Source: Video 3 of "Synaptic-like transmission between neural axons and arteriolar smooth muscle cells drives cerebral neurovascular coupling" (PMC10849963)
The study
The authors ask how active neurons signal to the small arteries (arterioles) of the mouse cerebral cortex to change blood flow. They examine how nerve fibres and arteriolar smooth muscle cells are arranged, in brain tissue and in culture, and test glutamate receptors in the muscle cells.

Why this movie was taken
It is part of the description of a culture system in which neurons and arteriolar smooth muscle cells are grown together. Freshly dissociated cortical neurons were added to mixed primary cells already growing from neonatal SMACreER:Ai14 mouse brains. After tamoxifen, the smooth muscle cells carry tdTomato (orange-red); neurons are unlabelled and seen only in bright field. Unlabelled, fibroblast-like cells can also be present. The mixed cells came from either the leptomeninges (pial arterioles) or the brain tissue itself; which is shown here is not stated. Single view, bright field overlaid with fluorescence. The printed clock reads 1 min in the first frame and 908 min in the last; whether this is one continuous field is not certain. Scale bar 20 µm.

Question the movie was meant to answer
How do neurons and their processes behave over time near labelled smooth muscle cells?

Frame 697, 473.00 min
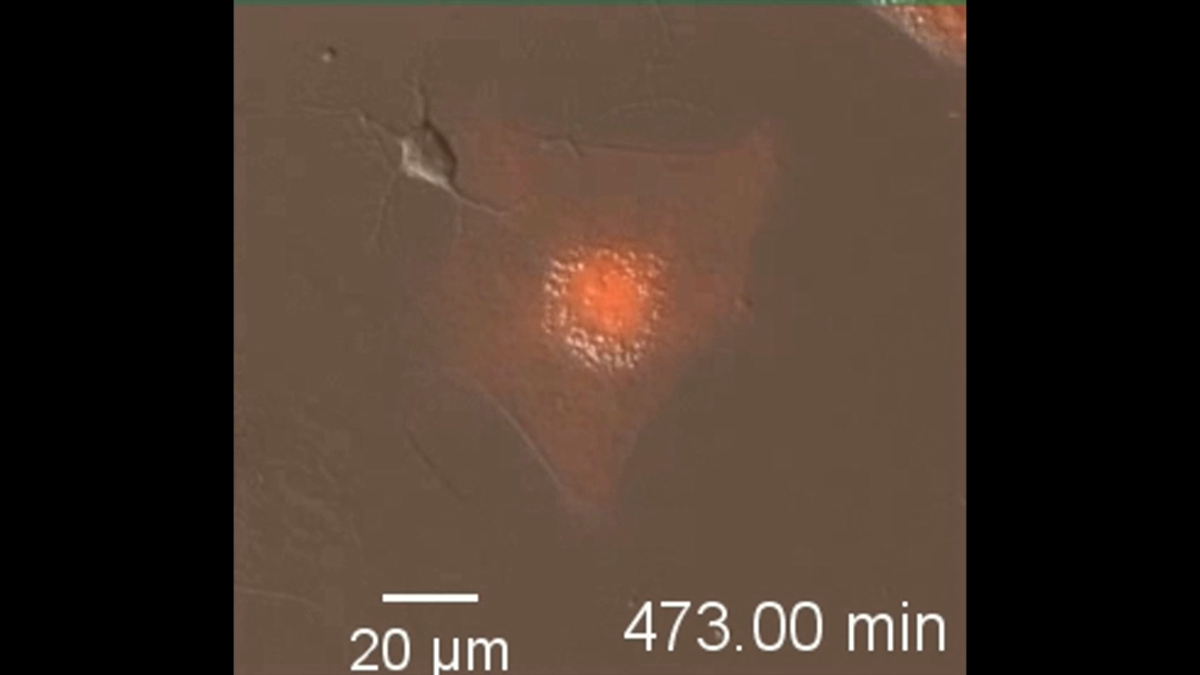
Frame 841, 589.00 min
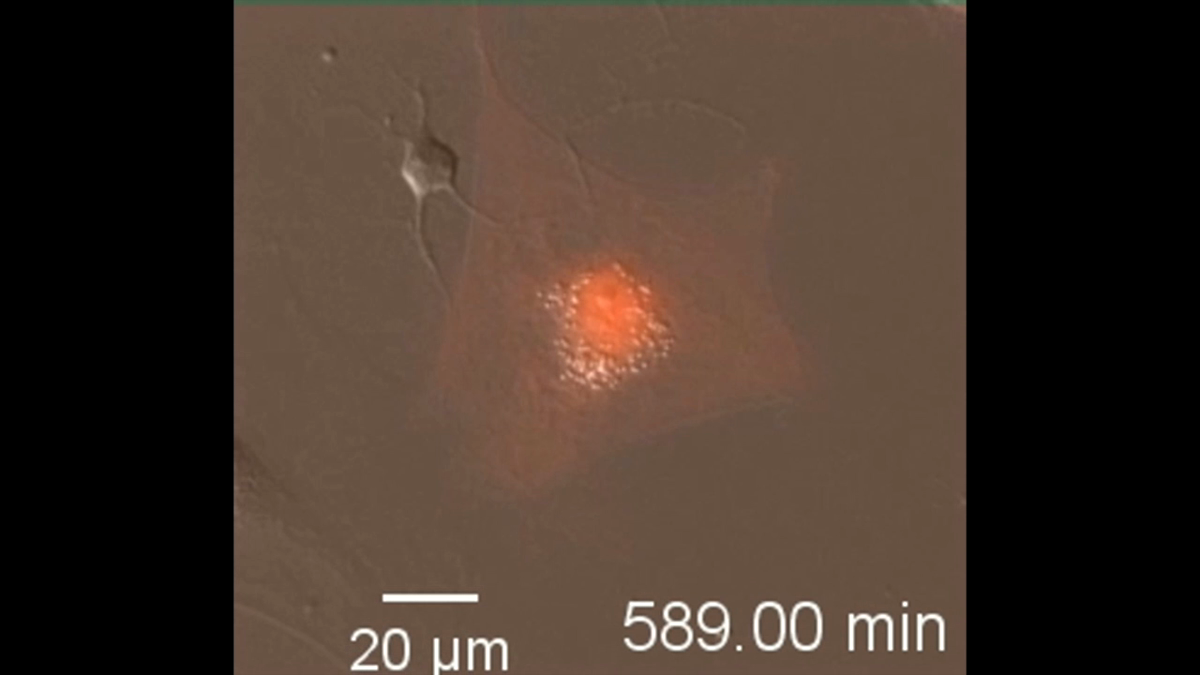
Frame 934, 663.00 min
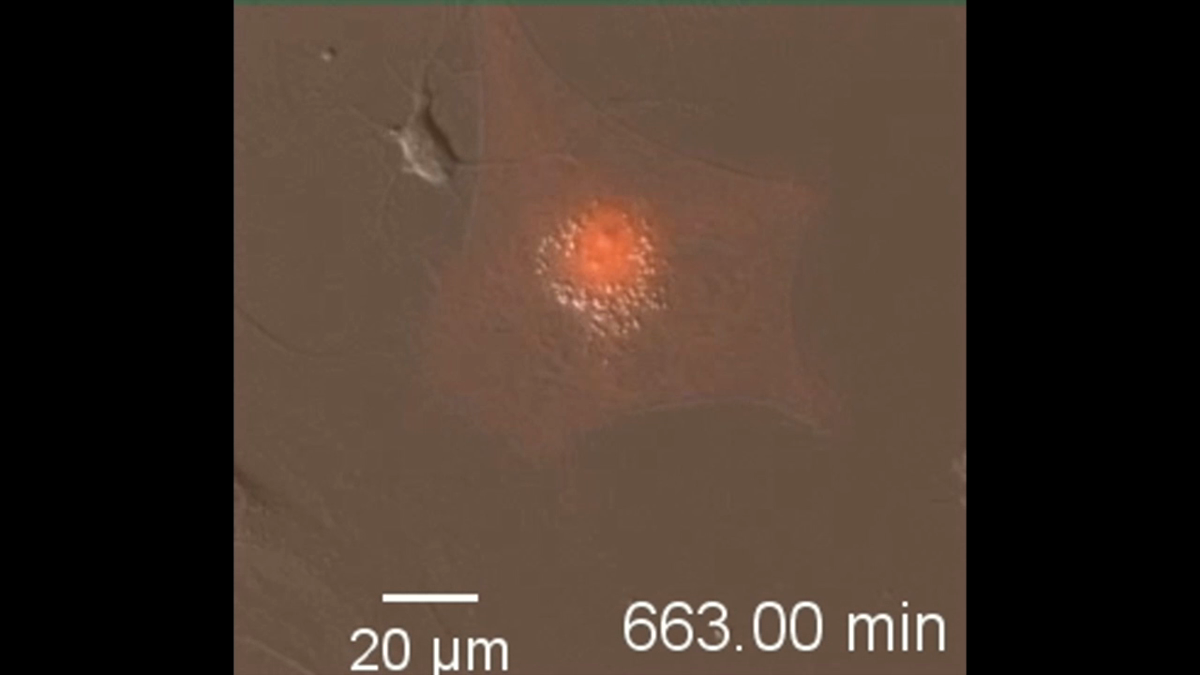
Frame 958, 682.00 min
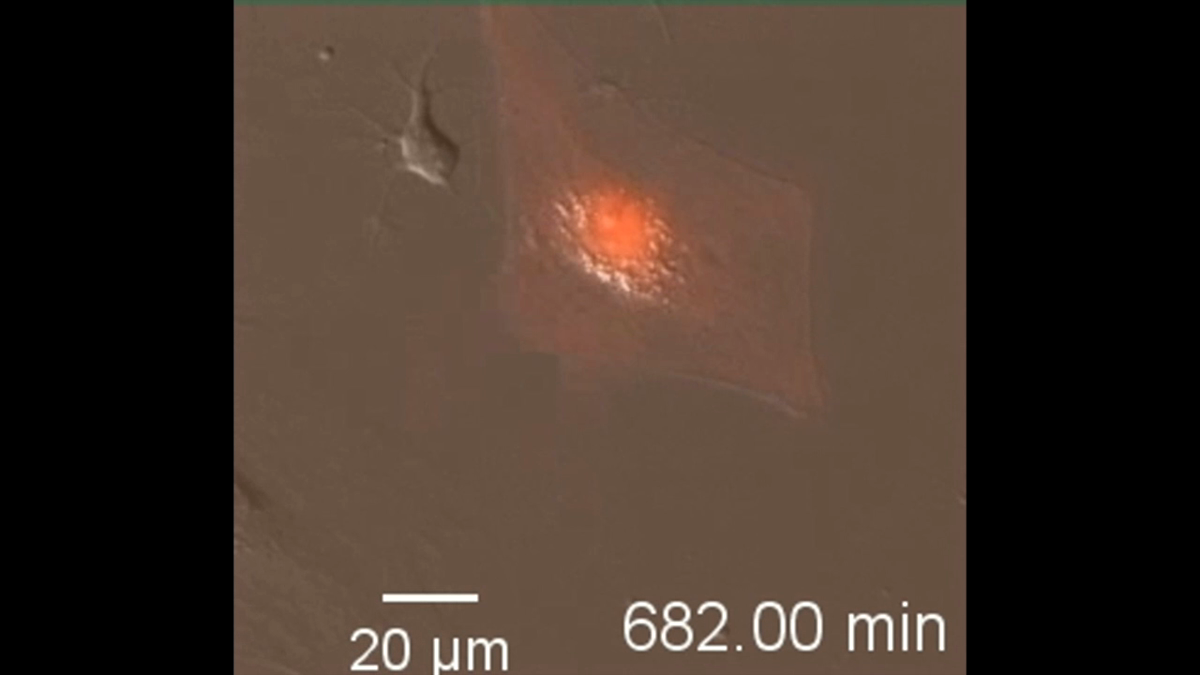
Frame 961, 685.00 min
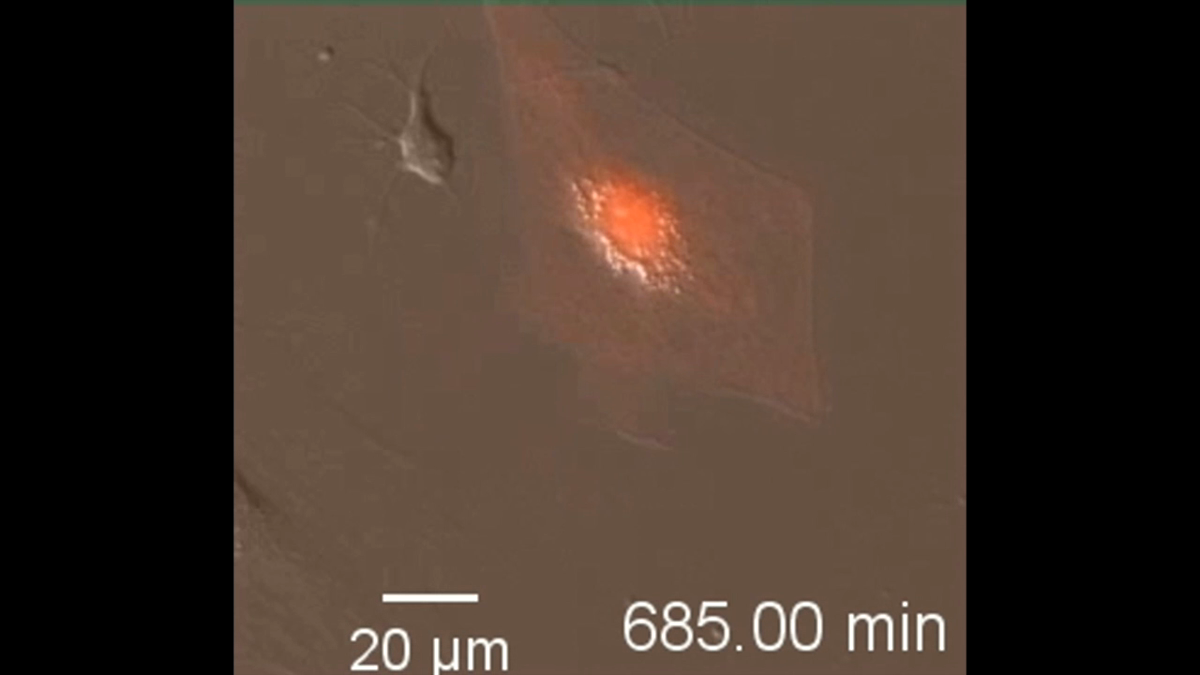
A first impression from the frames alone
The neuron links three times to the same strand region, and the links form suddenly as T- or Y-junctions, as in neurite zippering. Frames: a line from the neuron joins a strand at the muscle margin at about 431-459 min, again from 596 min, and again from about 776 min. The first two appear along about 15 µm or more within about 5 min and meet the strand side-on; the third follows gradual advance over the sheet. Known: neurite shafts can zipper and unzip laterally, with junctions set by adhesion and tension, which can be faster than growth-cone advance. Inference: the preferred partner may be a filament lying on or beside the muscle, so the apparent neuron-muscle junction could be partly a fibre-fibre junction. Both reading it as a growth cone finding muscle and reading it as chance remain open.

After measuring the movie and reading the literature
Neuron relinks to its own possibly cut-off branch
In one movie of one cultured mouse brain neuron, the cell links three times to a thin strand on a muscle cell, and the strand can be traced back by eye to an earlier branch of the same neuron that lost its visible connection when the muscle cell crawled across it, though whether it was really cut is untested.

What cannot be shown comes first. Cutting, survival, fusion and preference need a membrane label or more cells; this is one neuron in one compressed movie.

The first reader saw correctly that the neuron links three times to the same strand region at the muscle margin: at about 431-435, 594-596 and by 783 min. Two of three are sudden, bridging about 12-17 µm in 2.4-5 min; the third is gradual. Link 1 flickers in the kymograph (path share 0.08 at f646, 0.09 at f658), and link 2 drops out of the fixed path at f865 though the moved line is visible to about 649 min.

Zippering fits less well. Published vertices move at about 0.3-2 µm/min along shafts already touching. Here an open gap is crossed faster, no vertex is seen travelling, and before both sudden links the strand's side points at the neuron. Thin protrusions that touch and tighten, also described in that paper, explain this better. A zipper faster than 2.4-min sampling is not excluded.

What is the strand? Followed backwards by eye, it begins as a neurite leaving this soma (6-116 min). The muscle sheet then crosses its base. When the sheet thins near 183 min, relief in the gap has fallen from 5.7-14.4 to 2.2-2.5, while the distal part stays at 4.1-5.8. That is a strong loss, but not to background: the maximum there is 1.9, and one band stays at 2.5-3.9 through f346. A thin surviving thread is therefore as likely as a cut. The piece lengthens, forms a knob at about 296-320 min and sprouts.

So a partly process-to-process junction is supported for links 1 and 2. That the partner is the neuron's own earlier neurite is an inference (0.7); that it was fully cut is open (0.4). Lines are rearranged near 282-296 min, and identity lapses near 716-745 min before link 3. A separate barbed arc, present from the start, touches the strand and may be a substrate fibre. Between links the process also lies on muscle without the strand, so no preference is shown, and chance was not tested.

The paper uses this cell as Fig. 2a and circles the last junction as a putative neuron-muscle junction; the passages read do not describe the earlier links or the strand's history. Supplementary Figs 5-6 were unavailable. Muscle contact at that point is not excluded, and the paper's population counts and electron microscopy are untouched.

Rejoining is known in worms and was not seen in zebrafish, 0 of 7. What is left as new is the traced history of one example. Sparse membrane label with photoconversion of the distal piece would test it.

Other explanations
1. Zippering (first reader). For: T/Y junctions, tension, break and re-link. Against in 2 of 2 sudden links: a free gap is bridged in 2.4-5 min with no travelling vertex at 2.4-min sampling; published zipper vertices move about 0.3-2 µm/min along touching shafts (PMC5478281). A very fast zipper between decoded frames is not excluded. 0.15 for links 1-2; sliding after link 3 (f1108-1204) could be zippering.

2. Neurite never severed, only thinned or hidden. For: residual gap relief 2.5-3.9 in one band at f334-346, above background maximum; 20x NA 0.45 DIC can miss a thread. Against: relief fell from 5.7-14.4 while the distal piece stayed at 4-6. 0.5. The strand would still be its own process.

3. Unlabelled matrix or retraction fibre. For: a separate barbed arc is visible from about 6 min and touches the kink; lines are rearranged at f457-475. Against: the strand starts at the soma, lengthens, forms a knob and sprouts. 0.2 for the strand; likely for the arc.

4. Growth cone finding muscle membrane (authors). For: link 3 (1 of 3) crosses the sheet to its edge, and the process rests on the sheet between links. Against: the end point coincides with the strand/arc junction. 0.25 as the whole story; muscle contact there is not excluded.

5. Chance meeting of motile processes. Not tested; one cell gives no null. Remains open.

6. Muscle-edge fold 0.05; compression artefact below 0.05.

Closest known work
Nearest opened: PMC5478281 (passages): mouse olfactory axons zipper at about 1 µm/min; thin lateral protrusions touch and pull nearby axons. Same: junction shapes, tension, protrusions. Differs: no traced own piece, no muscle cell. This covers links of this kind.
PMC7382949 (passages): cut zebrafish axons did not reseal, 0 of 7; resealing not observed generally in vertebrates. Differs: laser, in vivo. It counts against expecting fusion.
PMC10167995 (passages): C. elegans axons reconnect and fuse with their severed part. Differs: worm, laser.
PMC8989329 and PMC5779230: openings only.
PMC10849963 (source, passages and figures opened): same cell, read as neuron-muscle junction.
What is left as new: only the traced history that the contact partner in this one example was probably the neuron's own earlier neurite. Survival of isolated neurites is recalled, not checked (a check found no test).

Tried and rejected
Splice or repeated-frame explanation: none in frame differences as listed to about f1129; later frames not listed. 'Whole line swings into place': the process bends at f637-643, but the bridging segment was absent before. Travelling zipper vertex: none in 2.4-min frames or kymographs. Masking by the sheet as cause of the gap: weakened but not rejected, because relief stays slightly above background in one band; detection 'through the sheet' at f262-286 may include the muscle edge. Brief link 2: rejected by eye, the line moved off the fixed path. Not run: a chance-contact null (needs more neurons), original unskipped frames (not available), membrane continuity, viability and fusion (need label). Other movies: no suitable control.

